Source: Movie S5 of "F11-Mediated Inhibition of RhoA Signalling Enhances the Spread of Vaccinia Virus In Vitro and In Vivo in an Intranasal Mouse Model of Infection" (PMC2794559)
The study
The authors made recombinant vaccinia viruses that lack the viral protein F11 or carry a form of it deficient in binding the host protein RhoA, and compared them with the wild-type Western Reserve strain in cultured cells and in mice.

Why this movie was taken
It is a close-up from a longer, 48 h plaque movie. A confluent monolayer of BS-C-1 cells under agarose is infected with the ΔF11L virus (no F11), which encodes YFP-A3, a fluorescently tagged viral core protein. Left panel: phase contrast, showing the cells. Right panel: YFP-A3 signal (white), marking infected cells. Images were taken every 10 min with a 5x objective. The clock (h:min) runs from 00:00 to 11:59 and starts when YFP-A3 was detected in the first infected cell, about 8 h after infection. Scale not stated.

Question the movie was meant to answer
How does the YFP-A3 signal change over 12 h, and what happens to the shape, position and mutual contacts of the cells in the monolayer?

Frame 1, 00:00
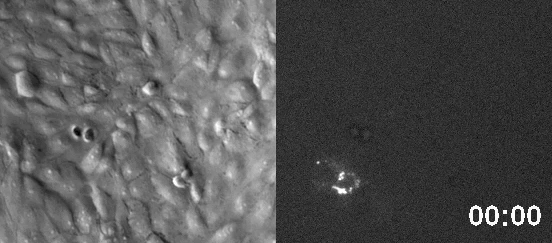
The system is a confluent sheet of BS-C-1 kidney epithelial cells, held in place by adhesion to the substrate and to one another. RhoA helps maintain that state by controlling actomyosin contractility and the actin cortex. Vaccinia replicates in cytoplasmic factories near the nucleus and makes core proteins such as A3 late, after its DNA has replicated. YFP-A3 therefore reports late gene expression and accumulating core protein or virions, not viral entry. In other work, wild-type F11 binds RhoA and blocks its signalling late in infection, which promotes cell migration and virus release and spread, while early contraction also needs F11 but runs through RhoC and ROCK in HeLa cells (PMC5425256). Without F11, the test is whether infected cells still contract, detach and move, and how readily infection reaches neighbours, with agarose limiting spread through the medium.

At clock zero, about 8 h after infection, one cell has clearly reached the late phase. Its YFP-A3 lies in bright clumps around a dark centre, probably factories and assembling virions around the nucleus, with a small spot farther out that could be a virion cluster. The sheet is almost closed, and most cells remain flat and tightly packed; only a tiny smooth oval lies between the first labelled cell and a still unlabelled neighbour, either a pinhole gap or a thin lamella. The few rounded cells lack clear YFP-A3, so they may be dividing or dying; neighbours could still be infected at an earlier, unlabelled stage.

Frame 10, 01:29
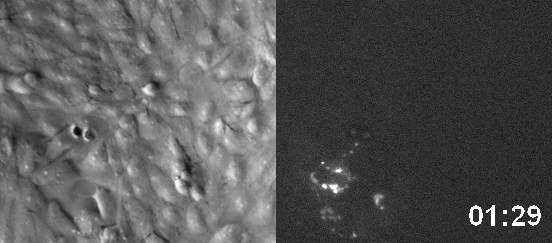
Late gene expression is now visible beyond the first cell. YFP-A3 appears by 00:20 in a second cell nearby and strengthens; a third patch, faint at 00:39, is clear by 00:59, with a few spots beyond it. Because vaccinia needs hours from entry to late protein, these neighbours must have been infected before clock zero, either by the inoculum or by early spread from the first cell. Their switch-on reports staggered infection, not transfer during this interval.

In the first cell, the YFP-A3 clumps spread into a wider, more broken ring, and a trail of spots extends outward from about 00:39. Virions are probably leaving the factories along microtubules, although the cell's edge is unclear.

The first two labelled cells already begin to part. The smooth oval lies exactly between them and widens steadily, while the second cell's edge facing it becomes steep and sharp; their YFP-A3 clusters also start to move apart. That favours a small gap opening as contacts fail, though a thin lamella is possible. A dark line also forms beside the first cell from about 00:30, probably another separating border. Neither cell rounds up or detaches. One unlabelled round cell pinches in around 00:59, then flattens into two bodies, favouring division over death.

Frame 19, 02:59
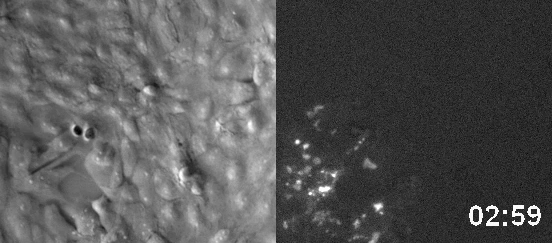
Late gene expression keeps spreading around the first cell, and the sheet opens there. Faint YFP-A3 spots appear beside the ring by 01:39 and brighten. A patch farther out is visible by 01:59, and another lights up on the opposite flank by 02:29. Their clustering fits early cell-to-cell spread, but nearby inoculum or material shed by the first cell could also contribute. The first cell's ring fragments, probably as virus clusters disperse or the cell body deforms. Its outward trail stays nearly in place, favouring accumulated clusters over virions in continuous transit.

From about 02:00 the oval is uniform, without cell texture and free of YFP-A3, so it is now probably a bare gap. Its area grows about fivefold between 01:39 and 02:59. The first and second infected cells withdraw to either side: the distance between their main YFP-A3 clusters is now roughly half as large again as at 00:59. A third bordering cell, which carries the patch seen at 02:29, gains a sharp, rounded edge, and the dark line beside the first cell opens into a straight slit. Infected cells can therefore retract and lose contacts without F11, by their own contractility or by yielding to tension. Cells farther away stay packed.

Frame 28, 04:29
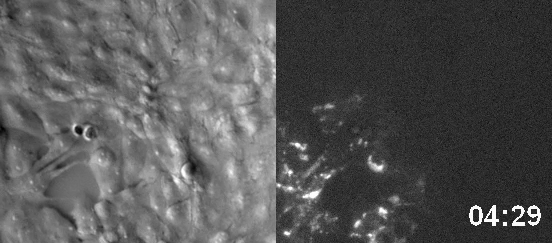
The infected cells keep pulling apart, and the bare gap between them enlarges by more than half. Infected cells border it. The first cell withdraws farther, its brightest YFP-A3 cluster stretching along the gap edge, while the second cell shifts the opposite way. Beside the slit, a diffuse YFP-A3 patch draws out into a straight rod from about 03:39, parallel to the strands there. These cells are probably being elongated between remaining attachments as contacts fail, either by their own contractility or by tension from neighbours. The slow, graded opening argues against sudden lysis. On the lower side, a thin line still crosses in front of the next cells from about 03:29, probably the edge of a thin sheet of cytoplasm that still bridges them.

At the gap's other edge, YFP-A3 brightens into a crescent around a dark centre, probably late protein accumulating beside the nucleus. Faint new patches appear farther out from about 03:29, in cells that still look packed, so late expression there precedes visible retraction.

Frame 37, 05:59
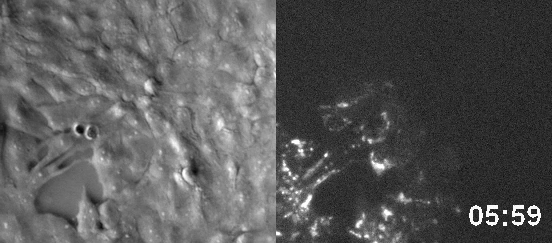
The infected cells keep retracting, and the hole enlarges fastest early in this interval. The thin sheet bridging its lower side is gone by about 04:39, probably withdrawn or torn, and the hole's area is about half as large again by 05:19 as at 04:19; it then grows much more slowly. From about 04:49, an infected cell on the lower edge forms a pointed spike. Its tip advances into the space rather than being left behind, so it is probably a narrow protrusion more than a retraction fibre. The first cell has by now drawn back by almost its own length, its brightest YFP-A3 cluster swinging to follow the edge, and the rod stays stretched beside the widening slits. This is displacement of still-tethered cells as the gap opens, not clear crawling through the sheet. Contractility with RhoA unblocked could drive it, but so could weakened adhesion under sheet tension; in HeLa cells, infection without F11 did not cause contraction (PMC5425256). This movie alone cannot separate them.

Late expression also advances beyond the hole. Scattered YFP-A3 spots above the crescent build between 04:39 and 05:59 into a broken ring around a dark centre, probably around one cell's nucleus. On the lower flank, a faint trail of spots reaches farther out from about 05:29. The sheet there remains closed, again placing late expression before visible retraction.

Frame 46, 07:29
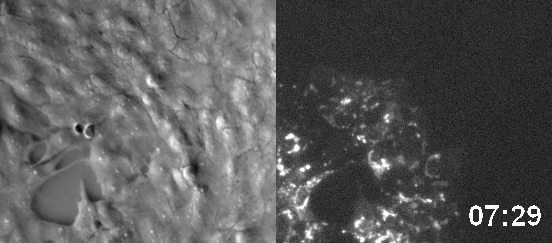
One stretched infected cell, or a process of it, appears to lose a tether and recoil. The YFP-A3 rod beside the slits thins and becomes beaded by 06:59 while its diffuse part gathers at the lower end. Within the next 10 min its two bright beads jump about half the rod's length toward that end, and they stay there as two compact spots to 07:29. The neighbouring slits round into oval openings divided by a thin strand. That fast shortening after hours of stretch suggests stored tension and a failed attachment, though local fragmentation could also contribute. The main hole widens slightly until about 07:00, then nearly stops, and the first two infected cells also stop separating at about twice their starting distance. The spike's tip continues slowly into the hole, so one process extends while neighbouring cells have stopped retracting.

Late expression moves farther outward. A hook of YFP-A3 emerges beyond the crescent around 06:19–06:29 and brightens, an arc joins it by 07:19, and spots multiply above and below. This contiguous advance, now more than six hours in, makes transfer from earlier-infected cells during the movie plausible. Most newly labelled cells remain packed, but a small dark spot, possibly a new gap, appears between the crescent and hook from about 06:59.

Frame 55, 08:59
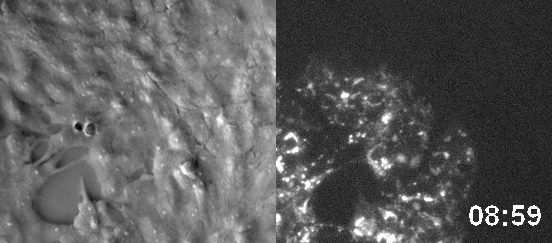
Infection keeps moving outward while the main hole has stopped growing. Beyond the hook, a cell gains a faint YFP-A3 haze around 07:39–07:59, which resolves into spots by 08:39 and brightens by 08:59. This probably reflects dispersed core protein followed by its concentration in factories and assembling virions. The hook itself fills out into a ring by 08:29, probably around a nucleus, and faint signal extends the upper flank similarly. This orderly outward advance, over eight hours in, strengthens the case for secondary cell-to-cell infection without F11, though late expression from the original inoculum remains possible.

Behind this front, contacts keep failing locally. The dark spot between crescent and hook widens into an angular cleft, supporting a new gap, and small openings develop beyond the slits. The spike's tip ends its advance around 07:49 and then holds its place while the cell body below draws into a more compact wedge, so the tip may have found an adhesion. YFP-A3 spots shift and form rows along the strands, probably virus clusters in stretched processes. The infected cells stay tethered, and those at the hole no longer move apart.

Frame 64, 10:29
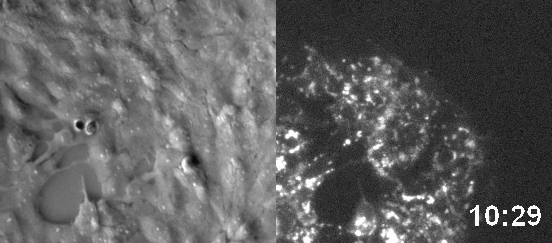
Late expression intensifies behind the front, which now creeps outward. Around the outermost labelled cell's dark centre, YFP-A3 closes into a clear ring by about 09:19 and persists, supporting perinuclear factories or virions. Between it and the crescent, scattered spots fill in a larger loop. The crescent's clumps break into finer spots by 09:59–10:29, probably as virions disperse from assembly sites, though deformation could also do this. Faint haze beyond the outer cell after 09:59 may mark the next infected cell, now late enough to fit secondary spread.

The hole no longer widens: its outer edge shifts slightly inward. The side openings change in opposite ways: the one farthest from the hole narrows from about 09:30, while the one just above the hole stays open and enlarges, and pale cell margins spread over part of the angular cleft. Infected cells may be respreading in places, so retraction is not a one-way collapse. Above the hole, a short row of YFP-A3 spots repeatedly gathers into a compact body and stretches out again within tens of minutes. Virus clusters are probably regrouping along a narrow process, with no sign of a lasting recoil. A refractile body near the outer front has been there since clock zero, before late expression reached it, so it does not show virus-induced rounding. The outer sheet stays packed.

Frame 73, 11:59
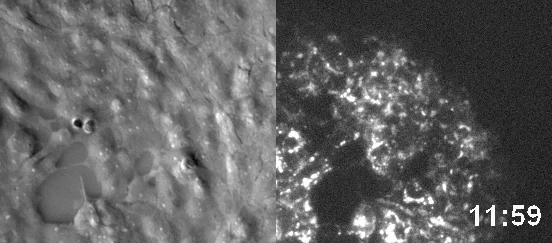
Retraction resumes locally while the infected patch keeps growing. The spike-bearing cell rounds its body below the hole by 11:29–11:59, while the tip holds its place and thins to a thread. The earlier protrusion is thus probably now a retraction fibre on a surviving adhesion, with YFP-A3 gathered into a compact ring in the cell body. Between the crescent and hook, the cleft, partly covered before, becomes a smooth, YFP-A3-free oval by 11:29, so contacts there have probably parted. The opening just above the main hole enlarges, and the strand between the two thins. By contrast, the farther opening that was narrowing becomes a small dark wedge. The main hole itself grows by only about a tenth.

At the front, haze beyond the outermost labelled cell gains spots by 11:19, supporting another cell entering late expression, and the upper flank extends similarly. The refractile body's bright rim shrinks without disappearing, and what changes it is unclear.

Over 12 h, infected cells beside the first one retract and deform yet stay tethered; the first cell withdraws by nearly its own length while the hole opens, then stays put, without continued outward migration. Late expression advances through largely packed cells. That fits contact-dependent spread without F11, but any F11 effect on its speed requires the wild-type comparison.

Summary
BS-C-1 cells form a sheet held by adhesions and balanced by RhoA-controlled contractility. Vaccinia replicates in cytoplasmic factories, so YFP-A3 reports late core protein and assembling virions. At 00:00 one cell, in a sheet closed but for a tiny smooth oval beside it, has clearly reached this stage. Its neighbours follow from 00:20; infected before the movie began, they show staggered infection. The oval lies between the first two labelled cells and widens into a bare hole by about 02:00. Those cells separate to about twice their starting distance by 06:29, the first withdrawing by almost its own length, then stop; both stay tethered. A spike from one bordering cell grows into the hole from about 04:49 and later thins to a thread. A stretched YFP-A3 rod shortens abruptly between 06:59 and 07:09, probably by recoil. The hole nearly stops widening after about 07:00, but late expression advances outward as a contiguous front, through cells that mostly remain packed, until 11:59. Behind it some smaller gaps open while another narrows. Cell-to-cell transmission without F11 probably drives the later advance, while contractility or weakened adhesion could explain the gaps.

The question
YFP-A3 expands from one cell (00:00) to a cluster (02:59), then a broad, brightening patch with perinuclear rings and dispersed spots (05:59, 08:59, 11:59). Near the first cell, cells retract, stretch and part, leaving a lasting hole. They are displaced while it opens, but keep tethers and do not go on migrating outward; most cells farther out, labelled or not, stay packed. The movie answers the descriptive question clearly for the signal and the hole, but only partly for individual shape, position and contacts, because phase contrast at 5x rarely resolves borders. In the wild-type companion close-up, many cells round up, and an existing gap grows to over a third of the field by 12 h; here the main hole reaches about 2%. The companion virus with RhoA-binding-deficient F11 (F11-VK) shows an intermediate, partly reversible opening. These fit a role for F11 and its RhoA binding in contraction and detachment, but one field per virus, with different starting gaps, cannot prove it.

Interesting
1. Late expression moves outward steadily, by about twice the first cell's length between 04:00 and 12:00, although the first cell needed about 8 h to show YFP-A3. Wild-type vaccinia is known to outpace its replication cycle because early-infected cells repel arriving virions toward uninfected ones (PMC3709573). That may also act without F11. In the single companion plaques, the labelled areas are similar at 12 h (equivalent radius about 10% larger for wild type) but the wild-type radius is about 40% larger at 24 h. Moderately sure of the pace, unsure why. Test: an early-promoter reporter, neutralising antibody, and an actin-tail-deficient virus, in replicate plaques.

2. Hole growth nearly stops while the front advances, and most newly labelled cells stay packed. Spread may not require extensive retraction, or retraction may need longer infection or a weak spot, such as the tiny oval present at the start. Fairly sure of the uncoupling, less of its cause. Test: track junctions and YFP-A3 per cell, with and without a ROCK inhibitor.

3. The rod's collapse within about 10 min, after hours of stretch, suggests stored tension released by a failed adhesion. Moderately sure; fragmentation could look similar, as the rod was already beaded. Test: image membrane and focal adhesions at higher magnification, cut processes by laser, and compare recoil between viruses.

